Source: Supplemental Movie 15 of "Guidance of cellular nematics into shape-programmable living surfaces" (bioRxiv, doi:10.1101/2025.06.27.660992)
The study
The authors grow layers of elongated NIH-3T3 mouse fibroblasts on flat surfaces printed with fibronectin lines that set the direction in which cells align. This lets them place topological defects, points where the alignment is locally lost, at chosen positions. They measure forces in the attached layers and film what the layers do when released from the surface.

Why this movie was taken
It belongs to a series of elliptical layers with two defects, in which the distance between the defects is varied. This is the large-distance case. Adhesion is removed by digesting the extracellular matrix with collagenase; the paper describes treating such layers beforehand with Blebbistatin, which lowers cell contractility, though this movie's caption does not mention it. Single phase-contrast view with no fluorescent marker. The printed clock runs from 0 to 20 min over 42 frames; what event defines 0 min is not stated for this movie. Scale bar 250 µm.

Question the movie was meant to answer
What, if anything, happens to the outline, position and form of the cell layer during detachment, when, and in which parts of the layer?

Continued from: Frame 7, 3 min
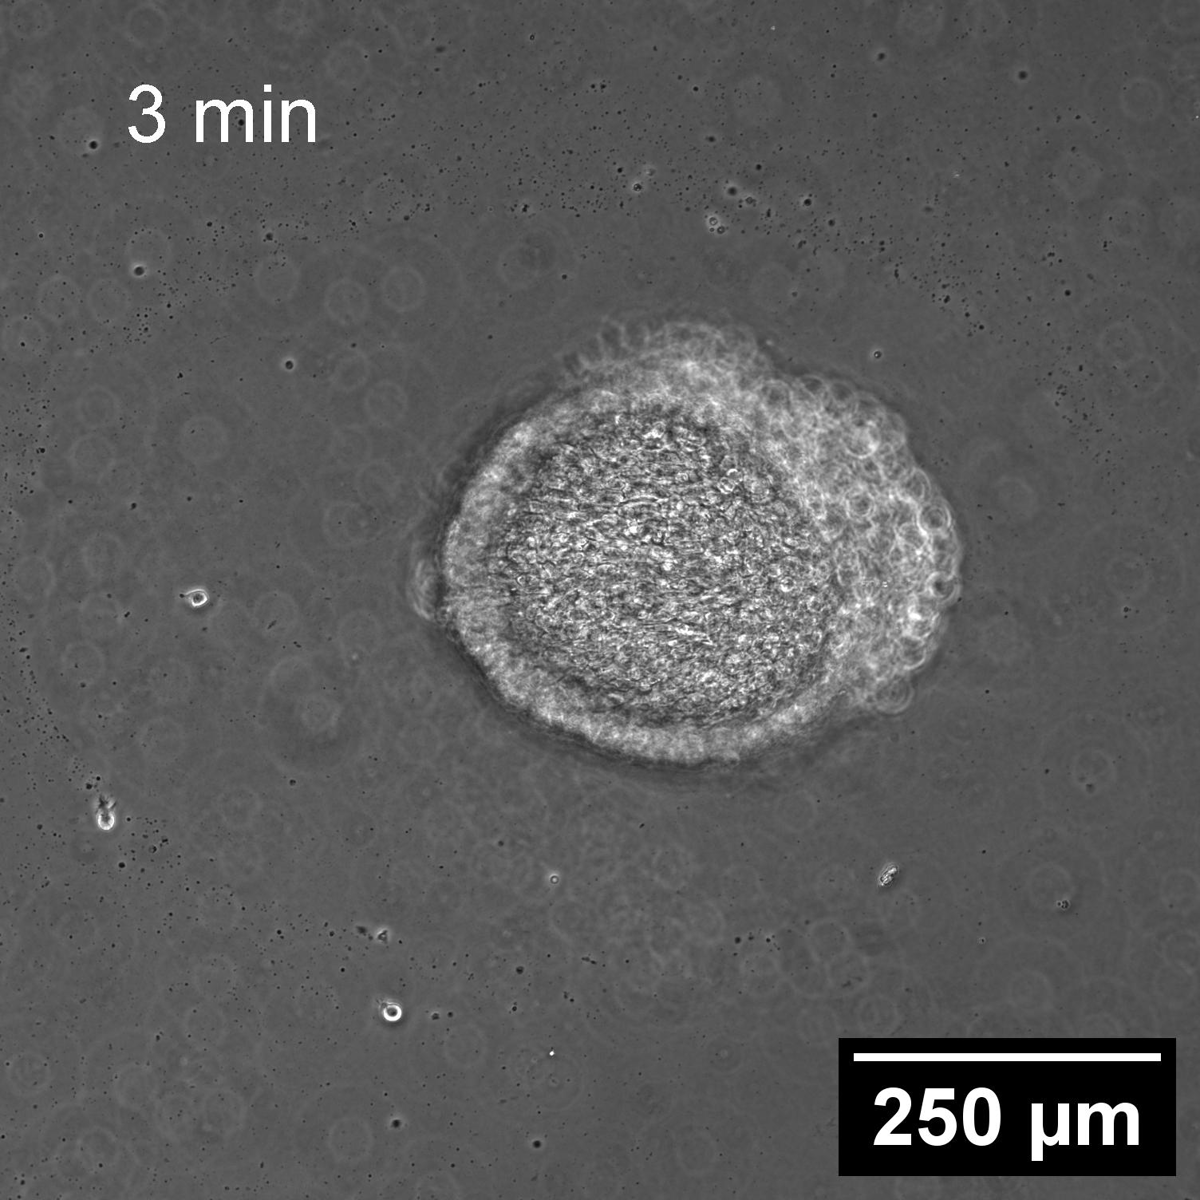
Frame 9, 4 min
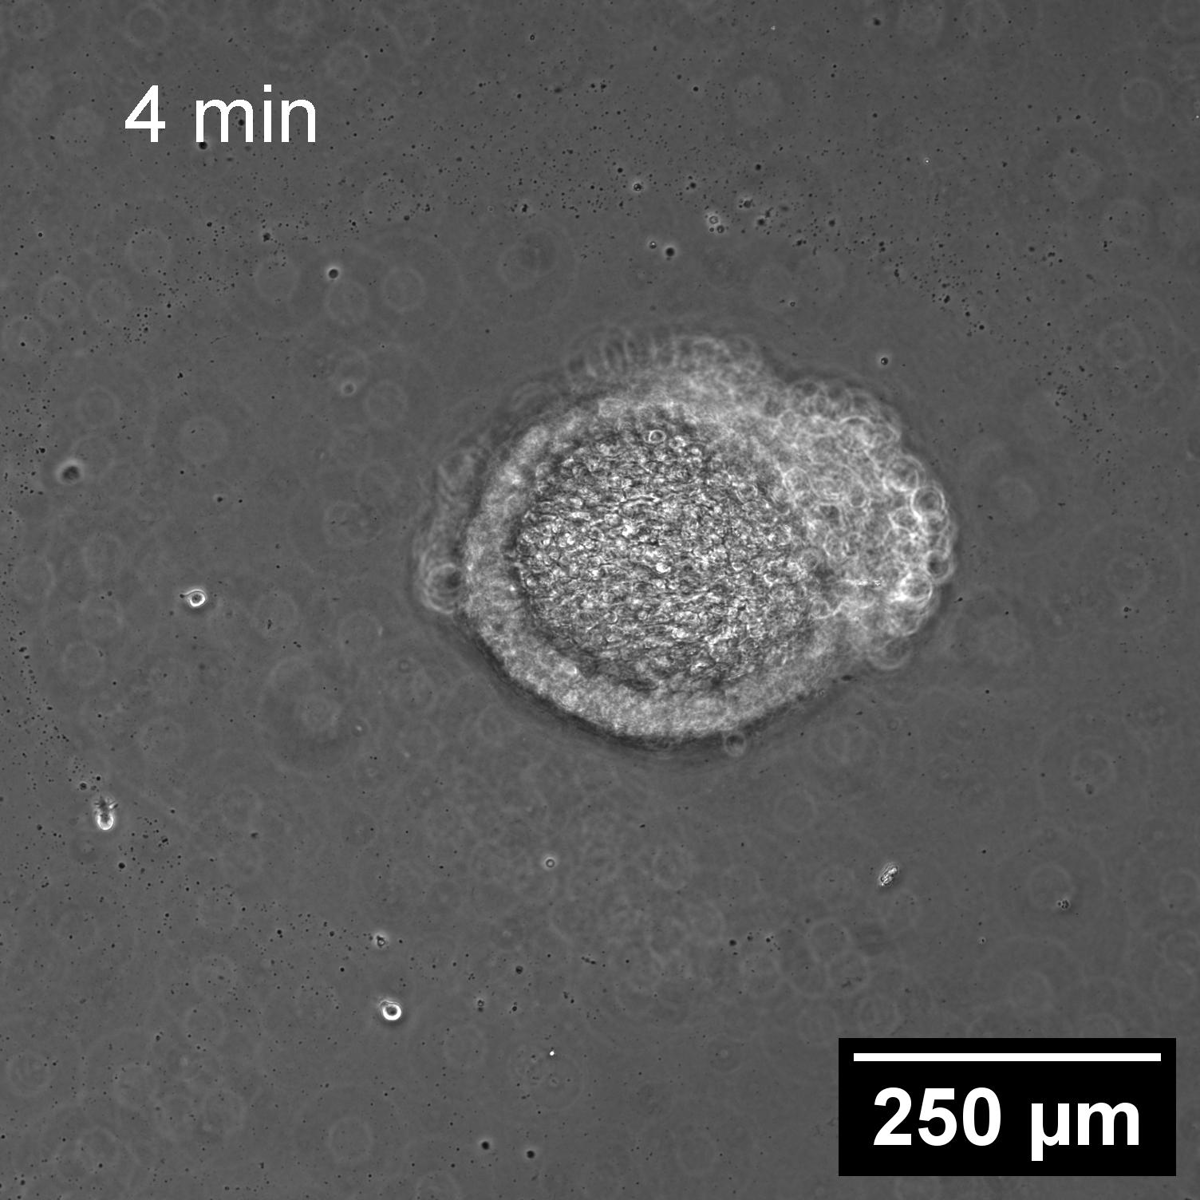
The cup keeps closing gradually as its base narrows, while its upper lip seems to flare outward above it. The in-focus floor shrinks by roughly 35 µm in both directions, to about 245 by 225 µm. The tissue in it does not shrink evenly, though: central cells close up by about 11% lengthwise over this minute and spread by about 2% crosswise. The crosswise loss is therefore mostly floor tissue turning up into the wall. Central tissue has now shortened to about 60% of its length at 1 min, far too much for cells still fixed to the surface; the middle stays put because it is where the shortening converges.

The faster tip's main wall and the former anchor corner's flank move inward by about 15–20 µm. Yet the blurred lobe beyond the faster tip stays out and broadens into a crescent, supporting wall tissue at another height. The slower tip's flap becomes narrower across, and a small dark pucker forms where it meets the floor, suggesting local buckling under uneven bending.

More floor cells look individually rounded, especially by the upper flank, as expected if they shorten or lose matrix anchors; a weak lengthwise order survives centrally. Residual myosin pull and elastic recoil remain indistinguishable.

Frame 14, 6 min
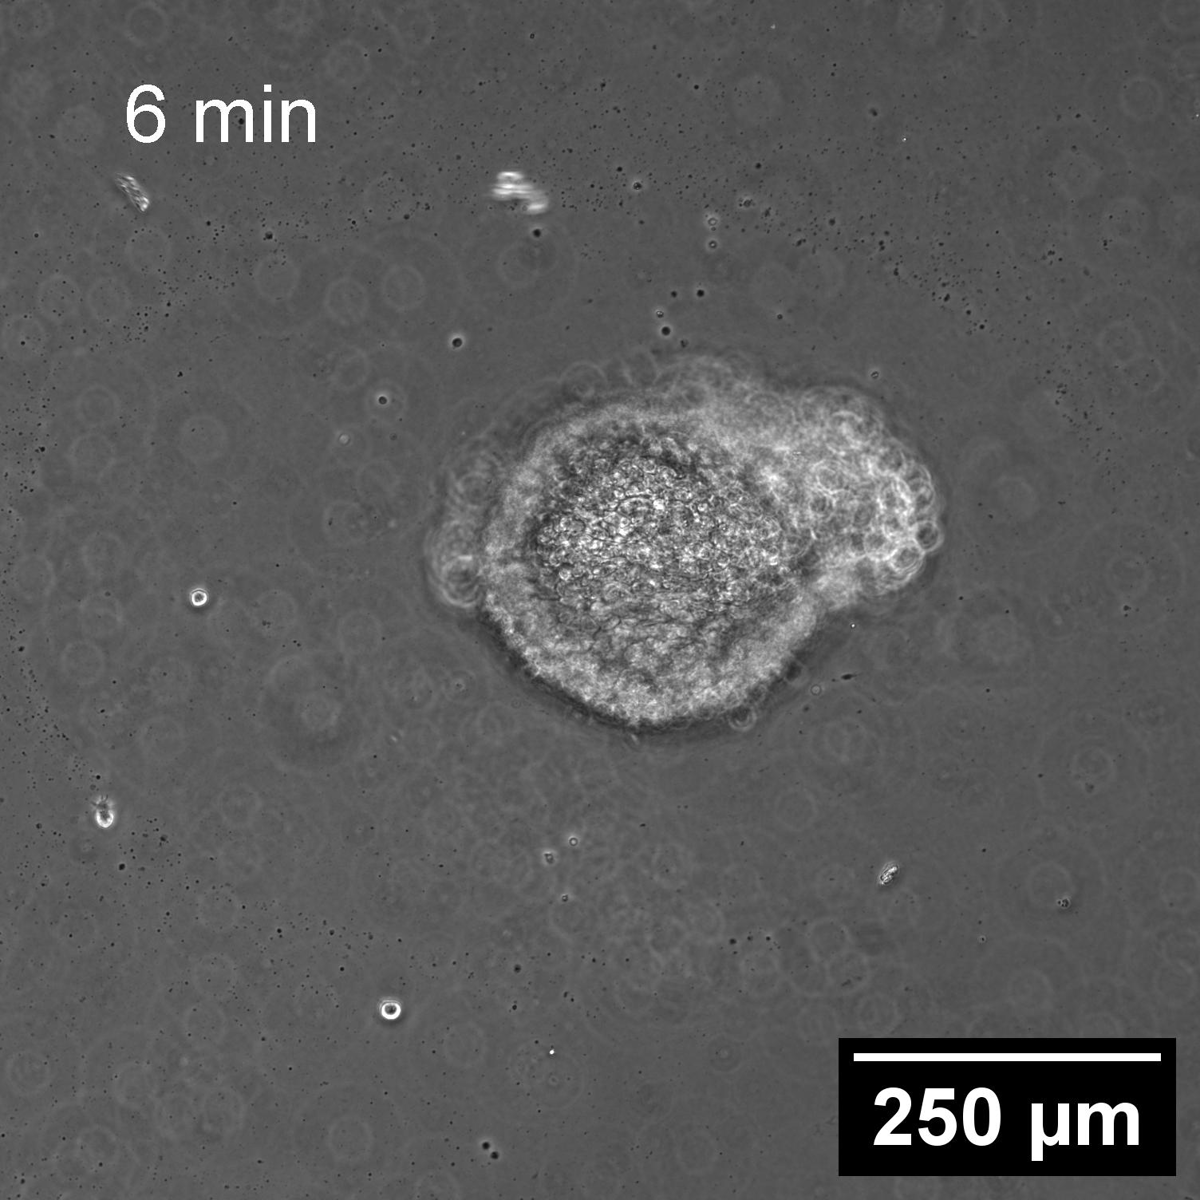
The cup continues to close slowly, and its floor now peels up unevenly, most clearly along the lower flank. The in-focus floor shrinks to roughly 205 by 180 µm, while the whole outline loses only about 20 µm lengthwise and 40 µm crosswise. Floor tissue by the lower flank moves inward by about 10 µm and blurs into the wall but keeps faint lengthwise streaks, so it is probably tilting or lifting without losing its cell order.

The middle of the floor keeps its position but not its length: it shortens by another 12–13% along the cells, to just over half of what it was at 1 min, while its crosswise spacing stays slightly open. The same directional shortening that began the recoil therefore continues in the floor, now several times slower.

The slower tip's flap is being gathered in: its lower lobe retracts by about 50 µm and the pucker deepens into a notch between flap and cup, supporting local buckling. Its outer edge, long nearly fixed, moves in about 10 µm. The upper lip and the faster tip's crescent also draw inward by about 10–20 µm, so the lip's outward flare is starting to reverse.

More floor cells look rounded toward the upper flank. Continued slow closure over two minutes fits viscous relaxation, residual myosin pull, or ongoing matrix digestion.

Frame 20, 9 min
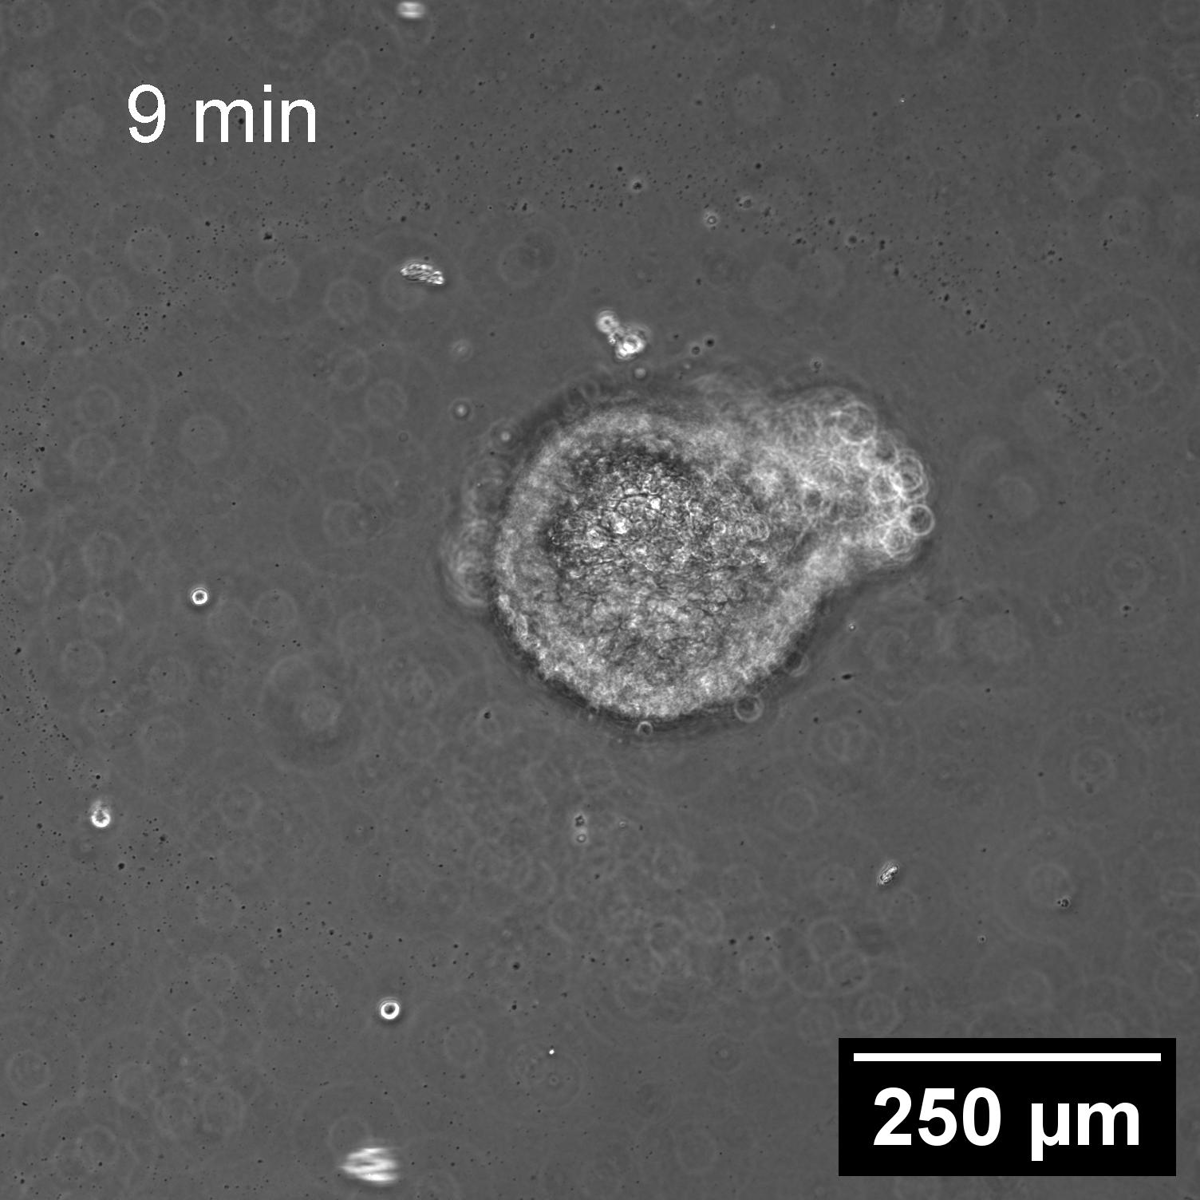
The cup is still closing, but only at a creep: the sheet loses about 15–20 µm in each direction over three minutes, compared with more than 100 µm in half a minute during the first recoil. The upper lip and the faster tip's crescent draw inward by roughly 10–20 µm and blur further, as expected if the wall is becoming taller or steeper.

The slower tip's flap narrows as its lower margin pulls in by about 25 µm, while its outer edge moves less than 10 µm inward and a similar distance toward the upper flank. It now forms a tapered spout of rounded cells, so the early asymmetry persists as a one-sided shape.

The floor shortens by a further 7% along its original cell direction and keeps its crosswise size, so the creep has the same direction as the first recoil. The floor also loses sharpness, especially toward the lower flank and slower tip, suggesting that more of it is tilting or lifting; cell rounding could contribute, and the lengthwise texture is now faint. The smooth slowing fits viscous relaxation of a released sheet, with weak myosin pull also possible.

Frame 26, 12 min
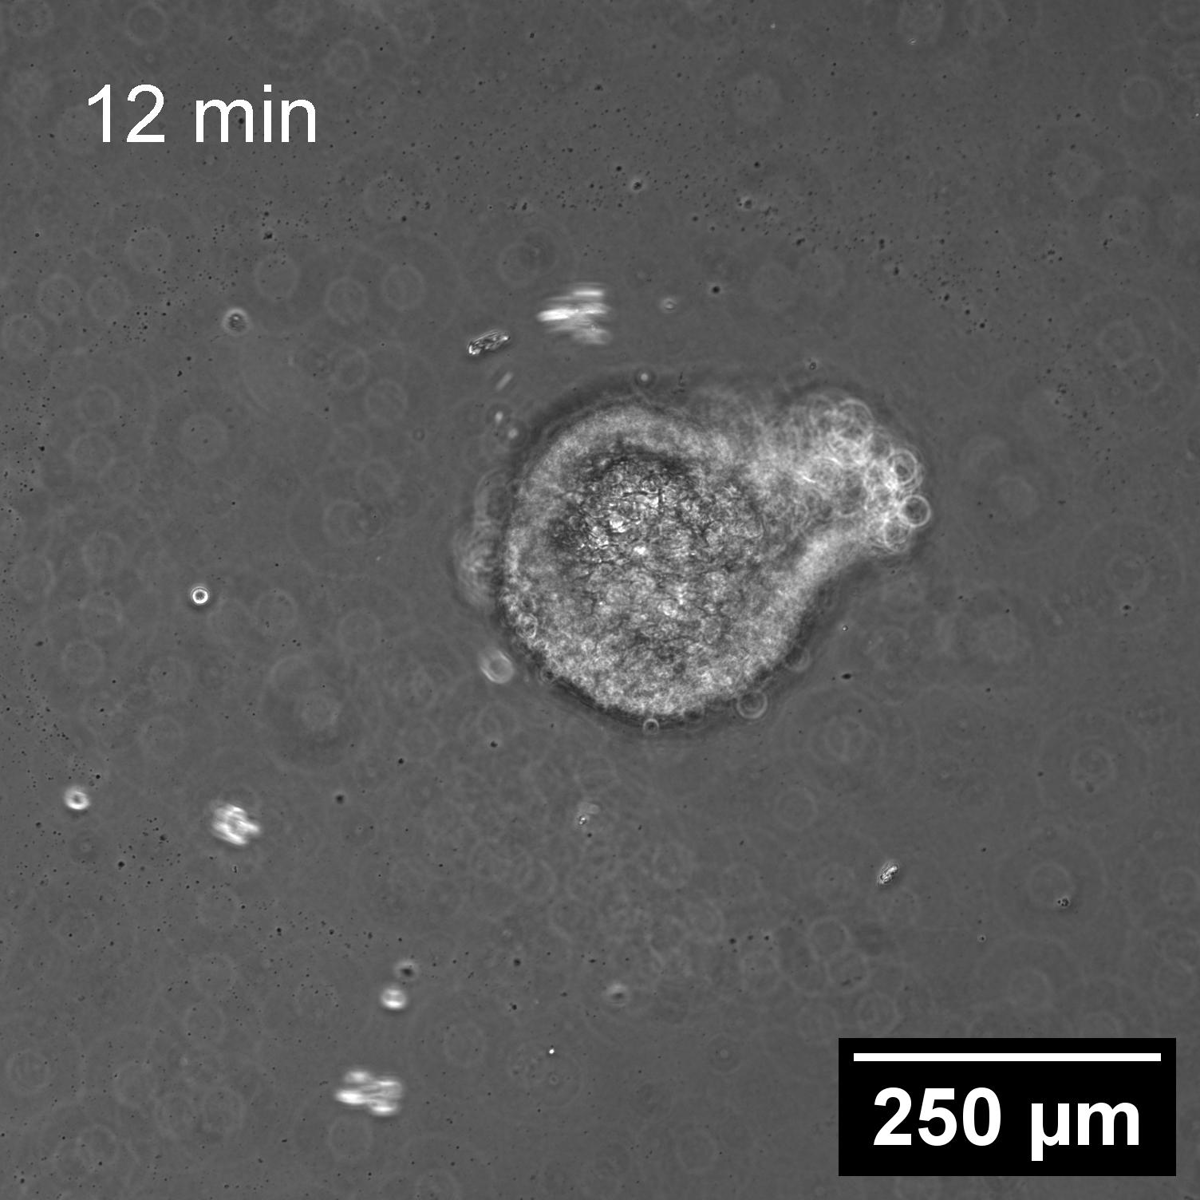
The cup is close to its settled shape, with only a slow tightening that runs through the whole body. Over three minutes the faster tip's crescent and wall draw in by about 5–10 µm, and the lower flank's outline hardly moves. The spout's end moves about 4 µm inward and 6 µm toward the upper flank, while the lower margin beside it pulls in by roughly 10 µm, smoothing the neck into a continuous curve. The early asymmetry is being rounded off rather than erased.

The floor shortens by about 4% along its original cell direction, roughly half as much as in the previous three minutes, with no crosswise change. The cup keeps its place while loose cell clumps drift past in the medium. Some remaining contact with the surface could hold it, or a heavy, settled cup might simply resist weak flow. The floor's edge blurs a little more, and dark gaps between its upper cells look sharper, perhaps because cells are rounding or the floor is buckling slightly.

Such slow, decelerating motion fits viscous relaxation of nearly spent stress. Weak myosin pull balanced by the folded tissue's stiffness would look similar.

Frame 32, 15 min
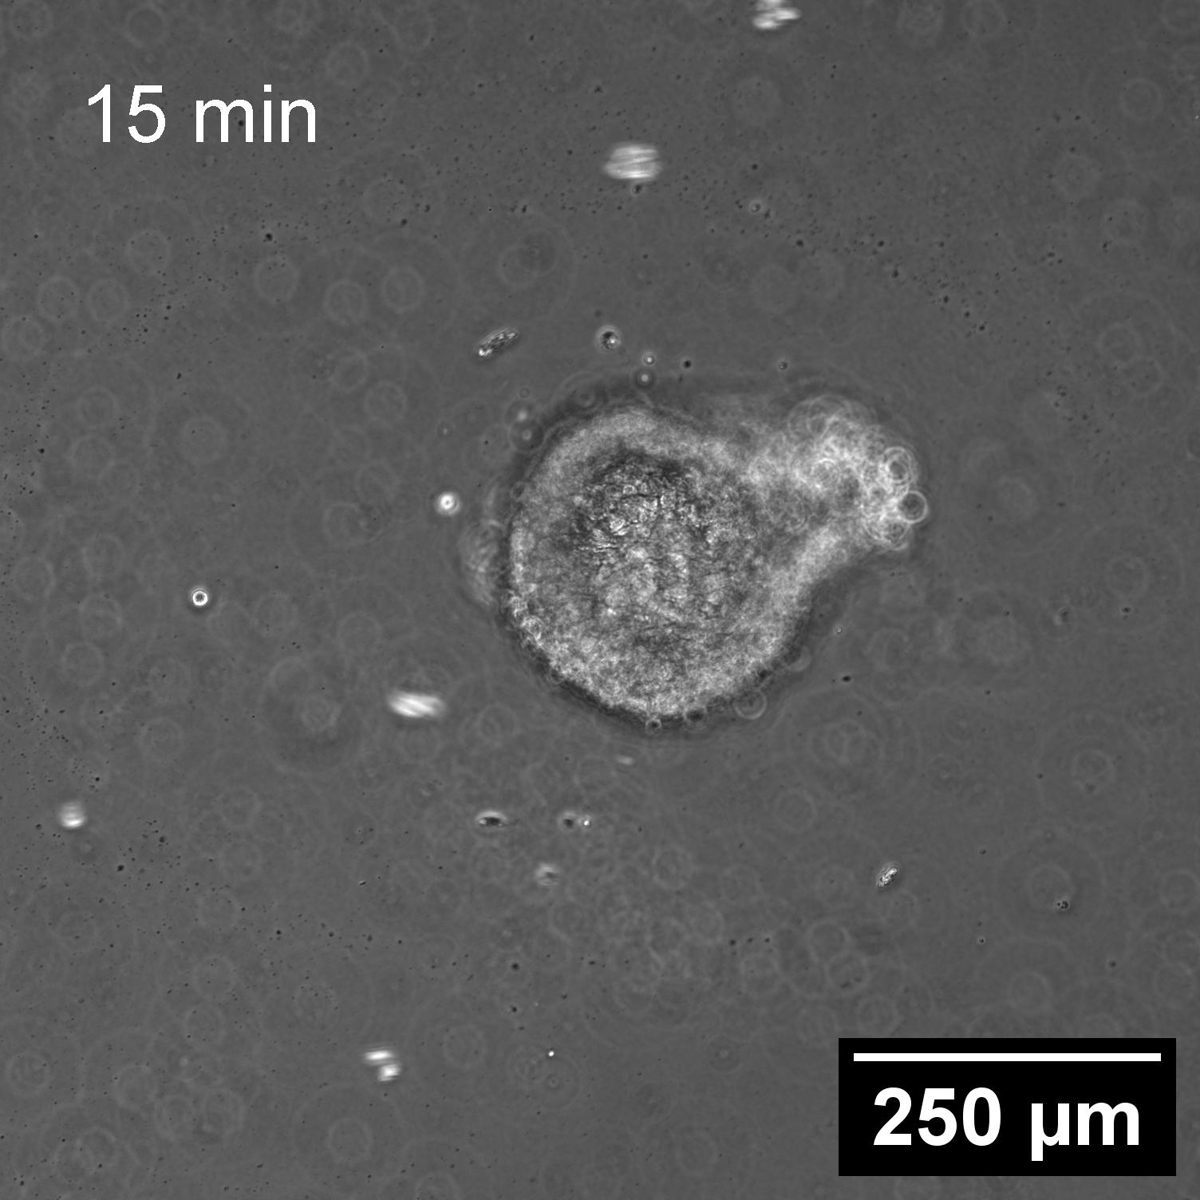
The cup has nearly stopped changing shape, so what drives its closure is now almost balanced by the folded tissue's resistance. Over three minutes the faster tip's crescent and wall draw in by only about 4 µm. The spout's end moves about 3 µm inward and 5 µm toward the upper flank, and the lower flank stays put. The spout and the crescent both persist, so the asymmetry set during the early recoil is being kept rather than corrected.

The floor shortens by only another 2–3% and about 1% crosswise, again less than in the interval before. Almost no lengthwise texture is left in it, although the strain still follows the direction the cells once had. Some bright cells dim and the dark gaps rearrange into short furrows, probably from further rounding, slight buckling or a small change in height.

The sheet stays in one piece despite continued exposure to collagenase, so its remaining cell contacts and matrix are enough to hold it together. The near standstill suits spent elastic recoil, though weak myosin pull held in balance could look the same.

